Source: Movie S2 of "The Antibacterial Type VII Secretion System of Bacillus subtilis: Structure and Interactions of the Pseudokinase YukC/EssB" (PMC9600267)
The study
The authors ask whether and how B. subtilis uses the T7SSb, a multiprotein secretion machine, in competition between cells of the same species, and study the structure and binding partners of its membrane protein YukC. The model effector is the toxin YxiD; YxxD is its immunity protein.

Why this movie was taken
Two strains were mixed at 5 attackers to 1 recipient and spotted on an agarose pad. The attacker here is ΔyukC, lacking the T7SSb component YukC; it has no fluorescence (dark rods). The recipient is ΔyxiD-yxxD, lacking toxin and immunity protein, with an inducible GFP (green rods). A companion movie uses wild-type attackers. Single panel: phase contrast (grey) overlaid with GFP (green), one frame every 20 min at 30°C. The printed clock runs from 00:00 to 07:00 (hours:minutes). In the companion movie, 7 h on the clock is 8 h after mixing; probably similar here. No scale bar.

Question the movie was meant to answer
What happens to the green recipient cells, in number, shape and position, when they grow among attackers lacking YukC?

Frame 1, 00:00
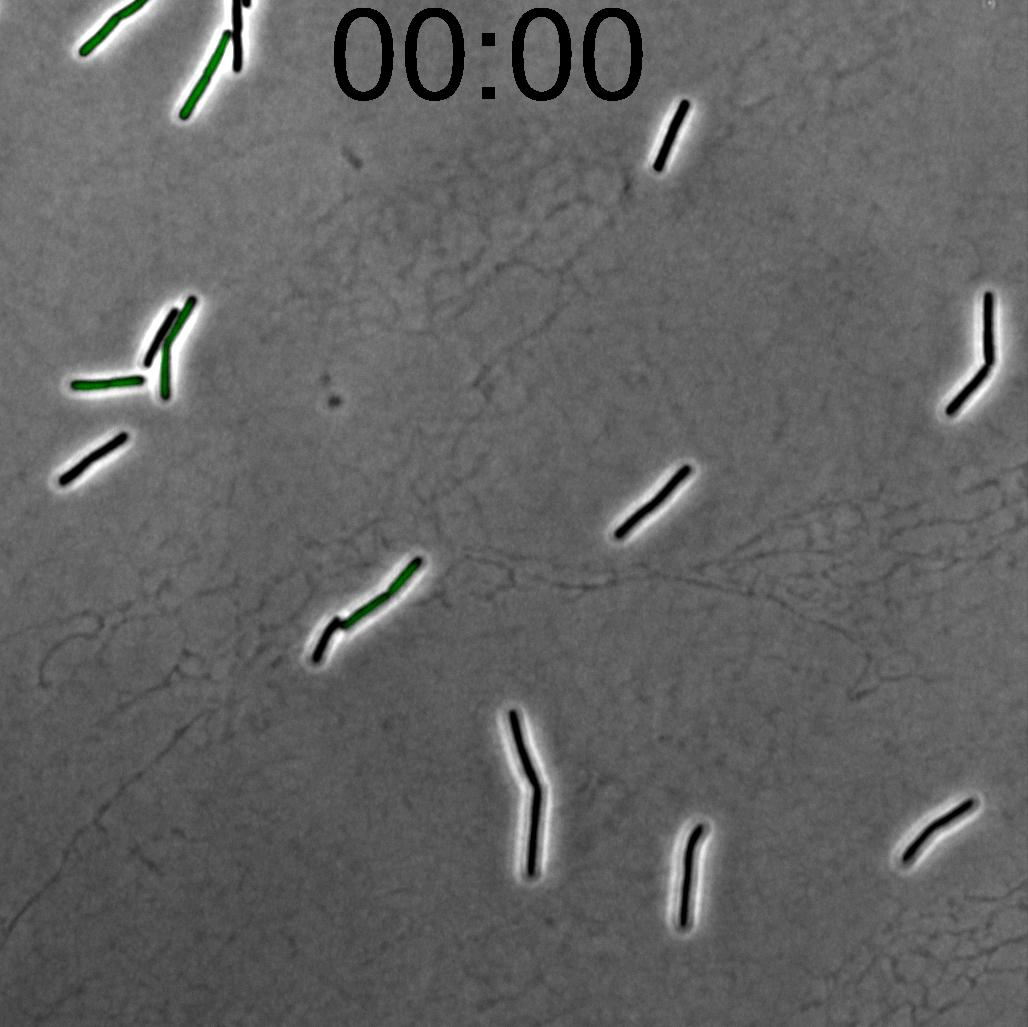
The two B. subtilis strains start as sparse, intact rods, with recipients already touching potential attackers. In the wild type, the T7SSb is a membrane-embedded machine in which YukC works alongside the ATPase YukB and other components to export LXG-type toxins such as YxiD. In other work, the toxic domain of YxiD is a nuclease: one strain's version cleaves tRNA (PMC12700104), while another's depletes chromosomal DNA and stops growth without drastic lysis (PMC8321402). The partner YxxD neutralises it in cells that make it. The recipients here lack YxxD, so YxiD delivered by a neighbour should harm them, while the attackers keep the toxin genes but lack YukC. The movie therefore tests whether removing this one component spares susceptible cells; the readout to watch is whether they keep multiplying, more than whether they burst.

About five GFP-positive recipient rods or short chains share the field with roughly twice as many unlabelled attackers. One recipient chain abuts an attacker end to end, and another lies alongside one, so contact-dependent delivery would be possible from the start. Both strains are uniformly phase-dark, and recipients retain GFP along their length, indicating dense cytoplasm and intact envelopes. The kinks in several rods probably mark division sites where sister cells remain joined by septal wall, as is common in growing B. subtilis. Growth itself cannot be judged from a single frame.

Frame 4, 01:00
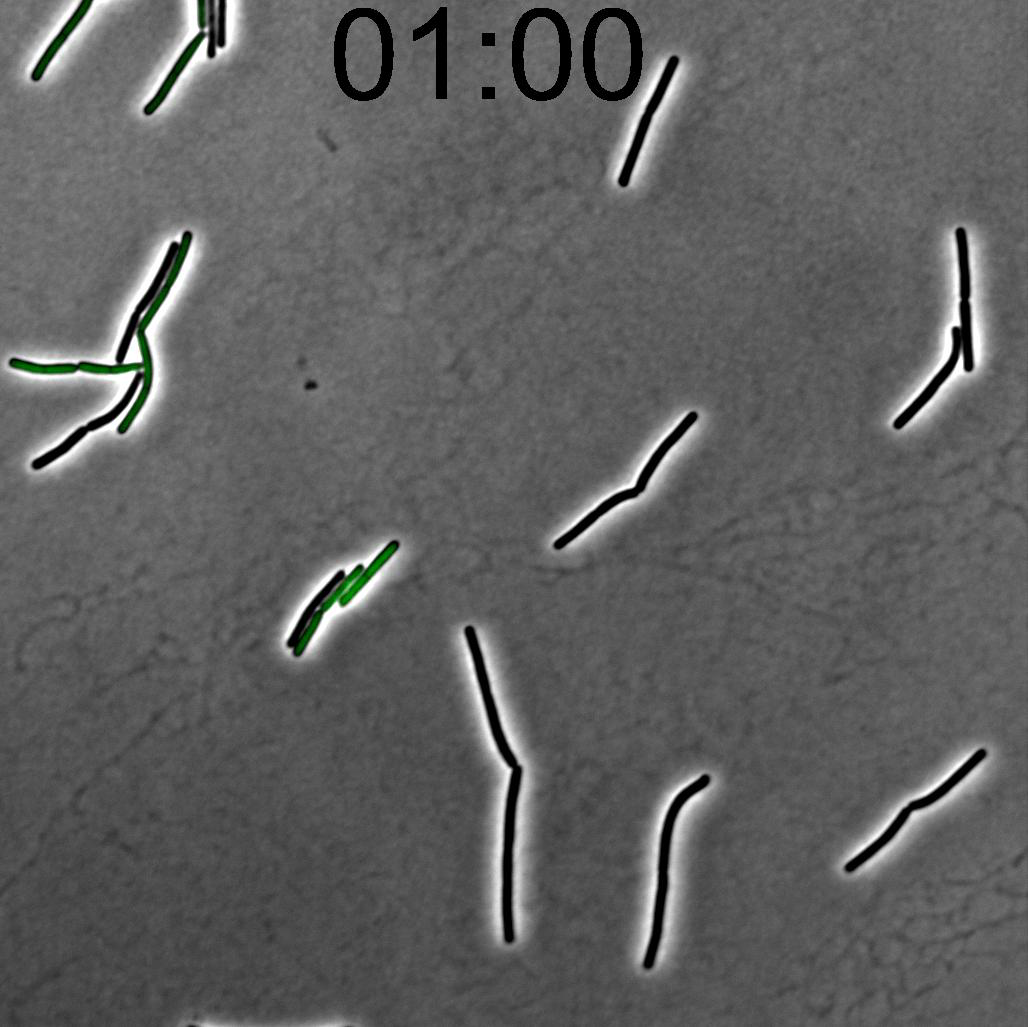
Both strains are in steady exponential growth, and the recipients keep pace with the attackers even where they touch. Over the hour, isolated attackers, the attacker beside the central recipient chain and the measurable recipients all lengthen about 1.9- to 2-fold, a doubling time near 60 minutes. No recipient lyses or shrinks. Their GFP dims by about a quarter while the cells stay phase-dark, so dilution by growth or bleaching is likelier than leakage. This fits failed delivery without YukC but hardly tests it: in the wild-type companion, recipients also roughly double and dim slightly in this first hour. In other work, cells in growing liquid cultures did not yet express the LXG toxin operons, which came on around early stationary phase (PMC8321402), so little toxin may be available yet.

Growth is also creating more contact. The central recipient chain, first end to end with an attacker, slides alongside it; its two sister cells then part at their septum and slip past each other. Wall-cleaving autolysins usually perform such separation, while elongation against neighbours probably supplies the push. In the cluster to the left, another attacker grows into the recipients. Other rods remain joined at kinks.

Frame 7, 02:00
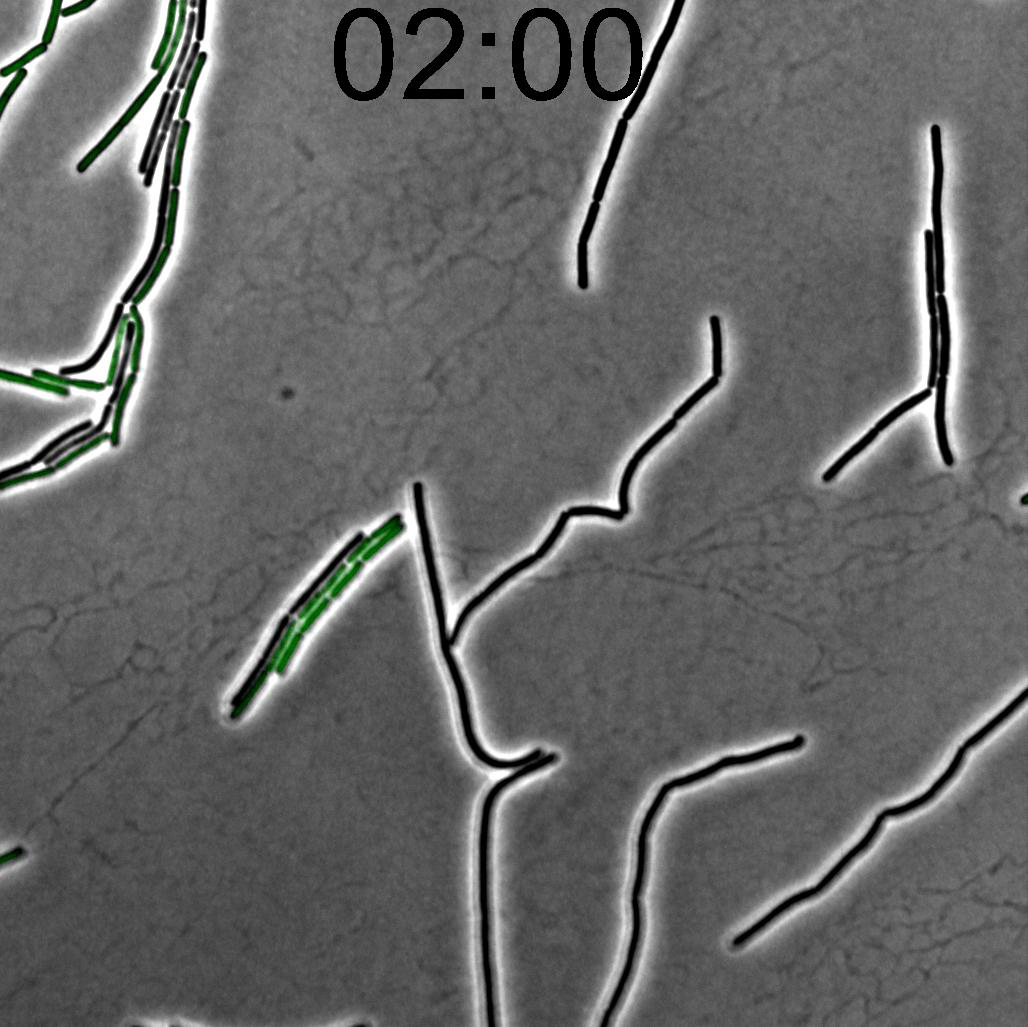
Recipients are still growing and dividing at nearly the rate of the attackers pressed against them. The central recipient lineage slightly more than doubles in area, a doubling time of about 50–55 minutes; isolated attacker chains double in about 45–50 minutes, slightly quicker than before, perhaps because cells are recovering from transfer to the pad. The small difference is within what crowded outlines allow. These recipients also form new septa, so cell length stays short while number rises. Their GFP levels off and none lyses. A nuclease toxin should slow growth, so the absence of a clear lag fits little YxiD delivery, but only weakly: beside wild-type attackers in the companion, recipients also still grow in this hour, about 1.6- to 1.7-fold.

Elongating chains are closing the gaps between lineages: the left cluster reaches the one above it, forming mixed bundles. Below the central recipients, two joined attackers first sharpen the bend at their shared septum, then separate late in the hour, their ends sliding alongside each other. Growth-generated force probably bends the junction while autolysins weaken it.

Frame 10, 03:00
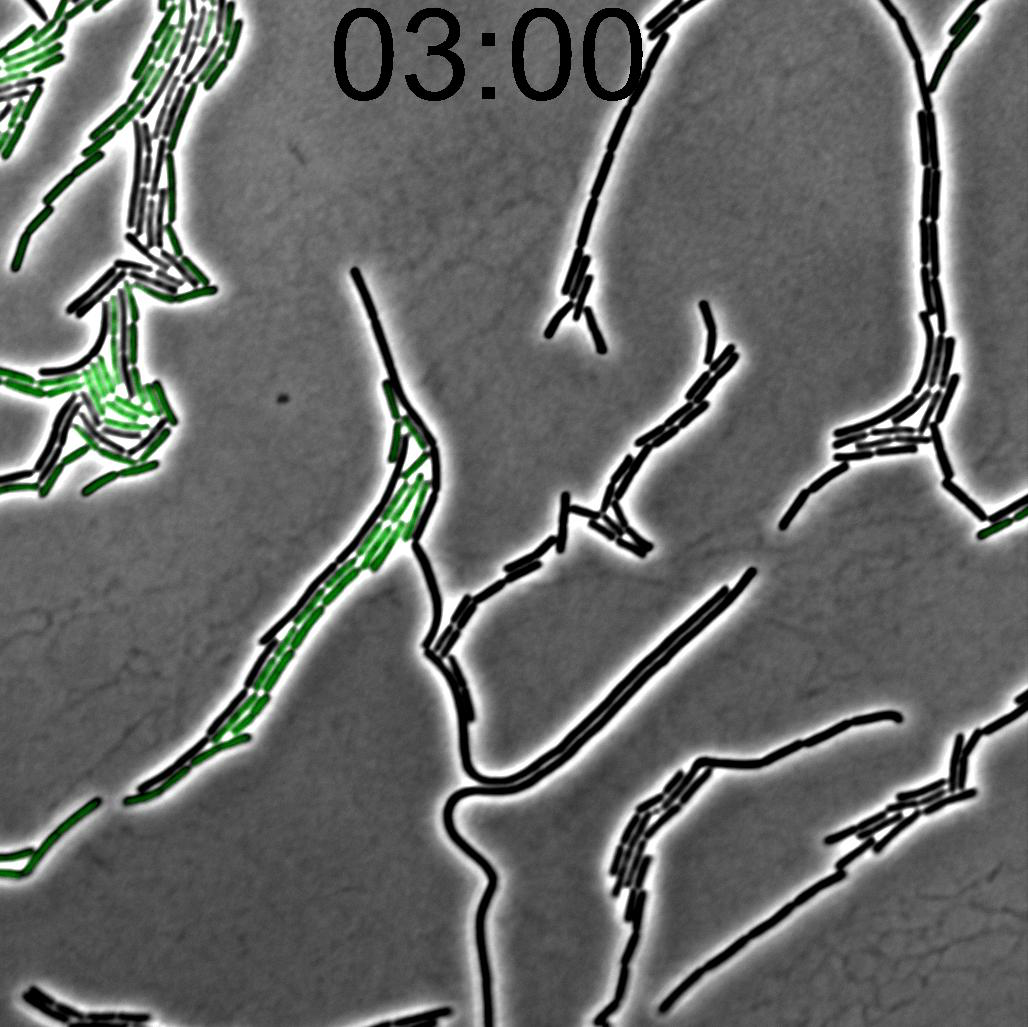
Recipients keep multiplying in close contact with ΔyukC attackers, as expected if little YxiD is delivered. The central recipients grow about 2.4-fold in area, form short rods in parallel rows, and show no lysis or GFP loss; comparable lineages among wild-type attackers in the companion manage only about 1.5-fold in this hour. Here the lineage meets a second attacker chain early in the hour and bends it aside by the end. In the left cluster, recipients pile up in a corner between attackers. Packed recipients look brighter partly because phase halo lightens crowded cells of both strains, but their GFP is also about twice that of sparsely bordered recipients in equally phase-dark parts of the cell. Why is unclear.

Crowding follows from how cells separate. Most attacker chains break into short cells that slip into side-by-side stacks, while the left bundle folds into a zigzag. One attacker lineage remains as long, smooth chains: the two arms that parted at the bend lengthen side by side, and the lower arm buckles, probably because elongation meets resistance along the pad. In other work, low SigD activity leaves cells chained through low autolysin expression (PMC13277317); that may apply here, although division itself could also be delayed.

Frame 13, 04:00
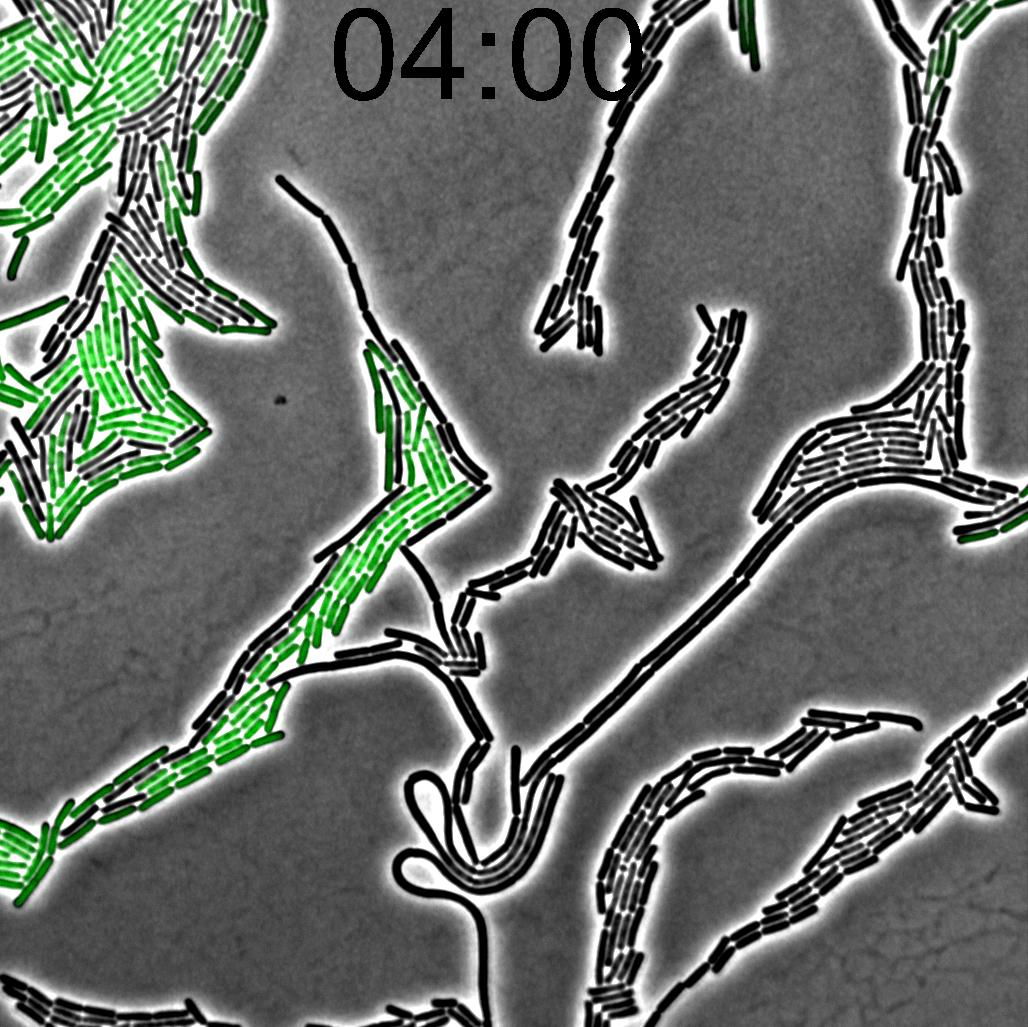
Recipients are still multiplying at close to the earlier pace, even as attackers press on them from more sides. The central lineage more than doubles in area, widening from a narrow bundle into several rows with a sharp elbow, and by 03:20 its tail meets another recipient chain growing in from outside. Comparable lineages among wild-type attackers grow only about 1.3- to 1.5-fold in this hour. An attacker chain separates at a junction early in the hour, its freed arm elongates toward the recipients, and by the end its tip wedges between them. The cells around that tip stay rod-shaped and GFP-positive. No lysis or thinning appears along the longer borders, as expected if ΔyukC attackers deliver little YxiD. GFP in recipients is rising overall and is about twofold higher in packed cells than in sparsely bordered ones, beyond what halo adds; GFP accumulation or less dilution is possible, and display scaling is unknown.

The long attacker chain meets another attacker cluster within about 20 minutes. With that end obstructed, continued elongation probably adds to the buckling already under way, folding its lower part into loops and parallel strands. Junctions now show along its straight arm and in the stacked strands, and free ends appear, favouring a chain of divided cells with late separation over blocked division.

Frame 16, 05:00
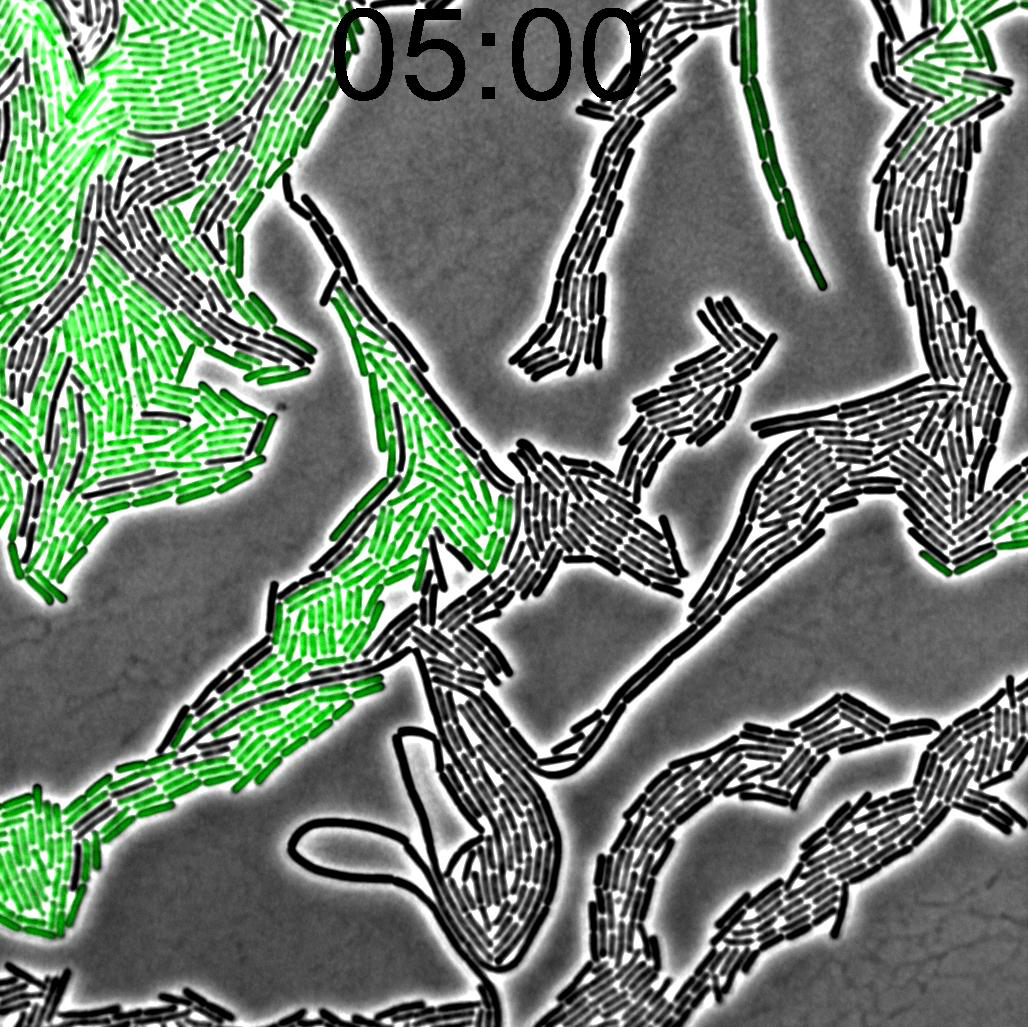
Recipients go on multiplying as attackers enclose them, so five hours of contact has produced no visible poisoning. The central lineage again doubles in area, whereas recipient lineages among wild-type attackers in the companion have almost stopped expanding by this hour. That contrast supports little YxiD delivery by ΔyukC cells better than survival alone. The attacker tip that wedged into the lineage extends into a line of cells dividing the band, and late in the hour the lineage's elbow grows into another attacker cluster. Recipients along both contacts stay rod-shaped and GFP-positive, without lysis or a cleared margin.

Crowding now reshapes the population. Recipients in the middle of the band turn across its axis and push the flanking attackers outward, and mixed rows at the upper right fold into zigzags; growth against confined neighbours probably buckles both. The attacker strands stacked in the fold part from the straight arm within about 20 minutes, then fill with parallel cells, while their smooth loops lengthen. A sparsely bordered recipient chain entering from above lengthens yet carries less than half the GFP of packed recipients. It has few attacker neighbours, so toxin is an unlikely reason; lineage differences in induction or dilution are possible.

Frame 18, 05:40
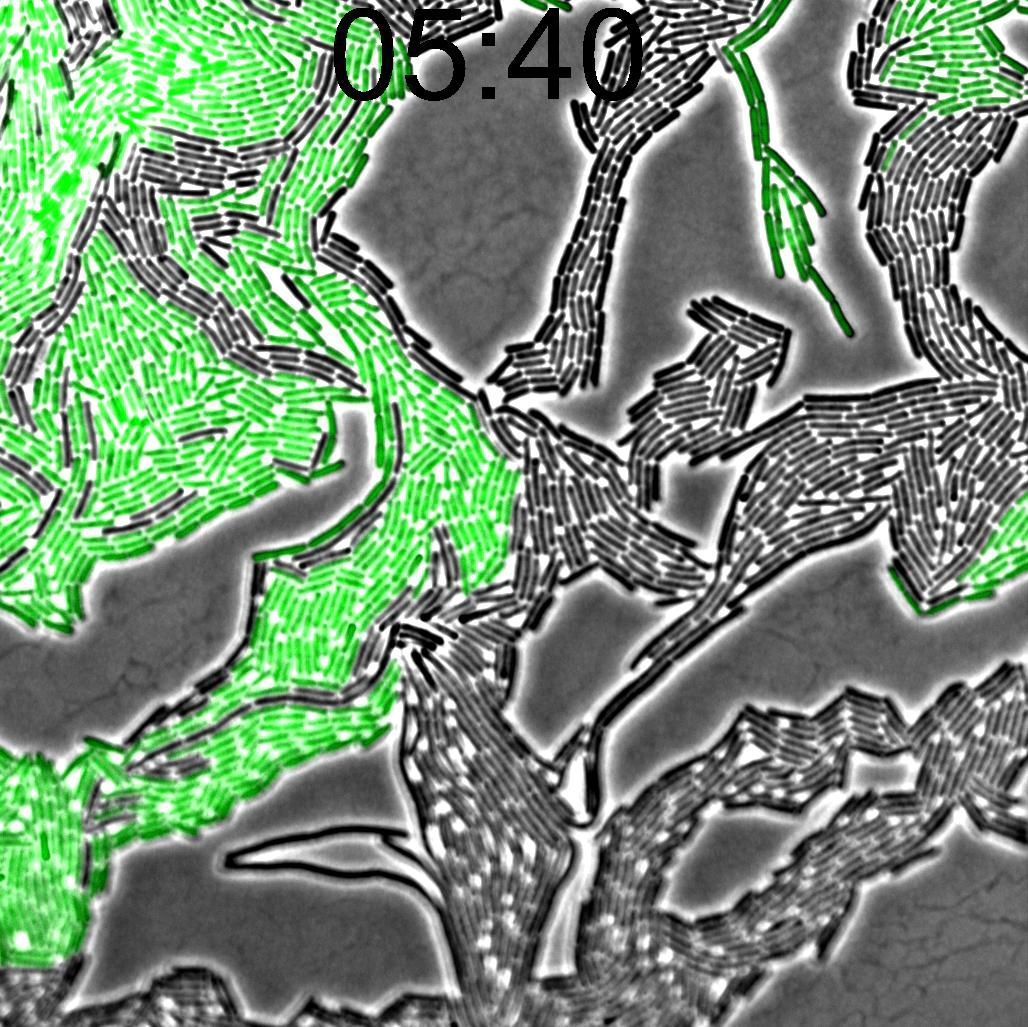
Recipients keep growing until further lineages merge, and they show no sign of poisoning. The left cluster reaches the central lineage, touching at its tip by about 05:20, then joining along a broad recipient-to-recipient front that traps the tip of an attacker bundle. The small gap around the attackers wedged in the central band also closes. Recipients beside these trapped attackers remain full-length, GFP-positive rods, as expected if ΔyukC cells deliver little YxiD; recipients among wild-type attackers in the companion have meanwhile stopped gaining area. Bright spots between cells in the lower region are not evidence of killing: they appear together in recipients and in attacker-only bundles, where defocus probably exaggerates gaps between cell ends.

The exposed recipient chain splits into side-by-side strands, so its cells still divide and separate; its GFP is rising but stays below that of the packed sheets. Attacker bundles also meet, and the smooth loops collapse, one against its bundle and the other into a narrow, pointed fold, probably under compression from elongation. Intensely bright patches in the left cluster may mark cells overlapping as crowding squeezes them out of the monolayer.

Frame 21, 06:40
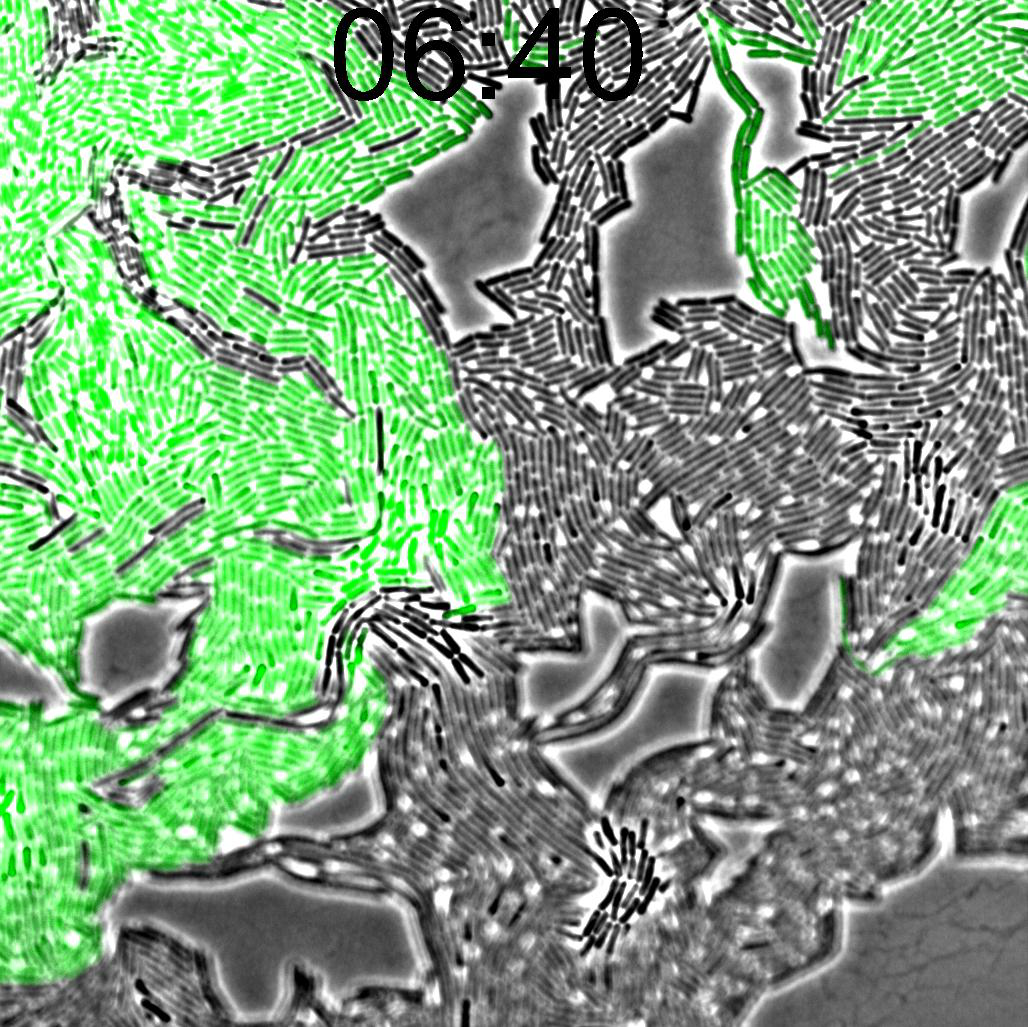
Growth is now pushing cells out of a filled monolayer in both strains, and recipients still show no sign of poisoning. Where two attacker bundles collide, a few very dark cells appear by 06:00 and become a broad patch by 06:40; another grows among attackers on the right. Between the merging recipient lineages, cells turn intensely bright and disordered from about 06:20. Elongation against jammed neighbours probably tilts or lifts cells into a second layer, supporting the earlier overlap guess; in E. coli microcolonies under agarose, mechanical forces drive a similar step from planar to three-dimensional growth (PMC4208374). Lysis would make cells pale rather than darker.

The recipient lineages fuse as the slit between them narrows at 06:20 and closes by 06:40, leaving a shrinking pocket of open agar. Recipients advance into open agar, but their long front with attackers on the right barely shifts, as expected if both sides push about equally. Recipients there stay rod-shaped and GFP-positive, consistent with little YxiD delivery. The formerly exposed chain fills into a compact patch whose GFP has roughly doubled since 05:00, so its earlier dimness did not mark failing cells.

